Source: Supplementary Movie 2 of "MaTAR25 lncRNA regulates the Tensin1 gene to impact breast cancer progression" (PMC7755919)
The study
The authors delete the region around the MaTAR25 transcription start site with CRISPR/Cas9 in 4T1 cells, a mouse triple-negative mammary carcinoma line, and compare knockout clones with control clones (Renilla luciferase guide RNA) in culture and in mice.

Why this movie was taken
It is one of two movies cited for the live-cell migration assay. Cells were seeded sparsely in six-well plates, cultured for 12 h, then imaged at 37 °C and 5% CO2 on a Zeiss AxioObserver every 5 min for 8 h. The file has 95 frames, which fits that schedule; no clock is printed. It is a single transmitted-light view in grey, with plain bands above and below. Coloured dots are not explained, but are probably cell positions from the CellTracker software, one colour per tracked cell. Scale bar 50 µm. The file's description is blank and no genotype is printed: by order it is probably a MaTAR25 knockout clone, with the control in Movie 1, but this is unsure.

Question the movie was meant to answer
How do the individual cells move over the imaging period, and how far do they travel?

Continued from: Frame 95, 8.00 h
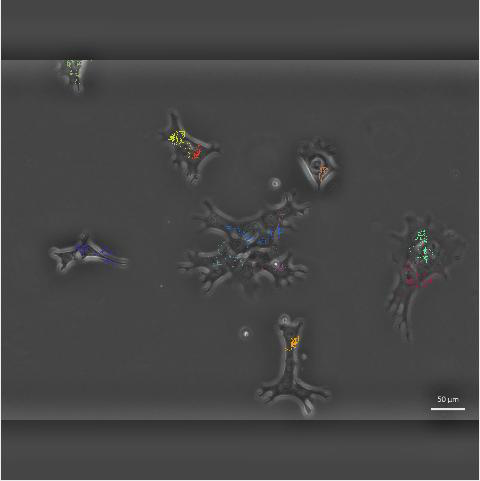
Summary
Migration needs protrusion, adhesion, contraction and rear release to be coordinated along one axis. These 4T1 cells, probably MaTAR25 knockouts, showed each step but rarely sustained the sequence. The upper left cell came closest: its body slid along an anchored arm by 1.79 h and again by 2.72 h, before it rounded at 3.40 h and left the field by 3.74 h. Its former partner rounded at 3.06 h, cleaved at 3.40 h and left two daughters that respread locally. The central group lost contacts and contracted by 4.34 h; the cell it freed rounded, probably divided between 4.68 and 4.94 h, and the group readhered and widened in place, with a second probable division at 7.32 h. The pair above the centre collapsed at 5.28 h and again at 5.87 h, yet had respread over its old site by 6.72 h. The right-hand upper cell rounded at 4.60 h, blebbed and recovered, while its neighbour repeatedly rebuilt its lower process. The upper right compact cell kept one front, which advanced about 20 µm by 4.00 h with the nucleus following, then stalled over an unreleased rear. By 8.00 h most cells were adherent and multipolar, their competing protrusions favouring stretch over travel.

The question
The movie answers this partly. Cells move by local, poorly directed reshaping: comparing 0.00, 4.34 and 8.00 h, most remain near their starting sites. The dots are recorded positions: a small marker of the same colour steps through several clouds as the cells move. The clouds span roughly 25-90 µm, the tightest around the two compact cells and the right cell of the pair. Total path length is not reliable, because the marker is often lost among its own dots and eight frames are exact repeats. Division (3.40 h), recoil (4.34 h) and collapse (5.28 h) add displacement that is not crawling; the left cell's marker strays toward its partner only during the collapse. The lower compact cell's dots stay at one end as it stretches to about 145 µm, and the upper left mover has none. In the companion movie, probably the control, the readable clouds are wider, about 70-120 µm, with a median near 90 against 60 µm here. That direction fits reduced migration after MaTAR25 loss, but the genotypes are unlabelled, faint clouds are only partly recovered, and the companion cells are more crowded. Two fields cannot settle it.

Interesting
First, some cells round and respread without clear division, notably the pair's left cell (5.28-5.36 h) and the joint collapse at 5.87 h. Partial loss of adhesion can itself trigger contractile rounding outside mitosis, and the contraction removes more adhesion (PMC10165398, HeLa cells), so grip may be unstable here. The companion movie also contains rounded cells and clumps, so rounding in general is not clearly a knockout trait. I am fairly confident of the cycle, but not of its cause. Paxillin and histone reporters, with traction force microscopy and mild ROCK inhibition, would separate grip failure from mitosis.

Second, the lower compact cell rounded and formed a waist (2.13-2.30 h), but never showed two separate daughters. Cytokinesis may have failed, leaving a binucleate cell, or it may never have divided. Confidence is low; a histone and membrane label, followed by nuclear counts in both genotypes, would decide.

Third, the right-hand lower cell regrew a process to the bulb left by its faded thread (6.30-6.72 h). A persistent retraction fibre may guide protrusions back to old sites and limit exploration; in mitotic cells such fibres keep a memory of the interphase shape (PMC7614879). Confidence is moderate for reuse, low for the consequence; membrane and integrin imaging, with laser cutting of fibres, would test it.

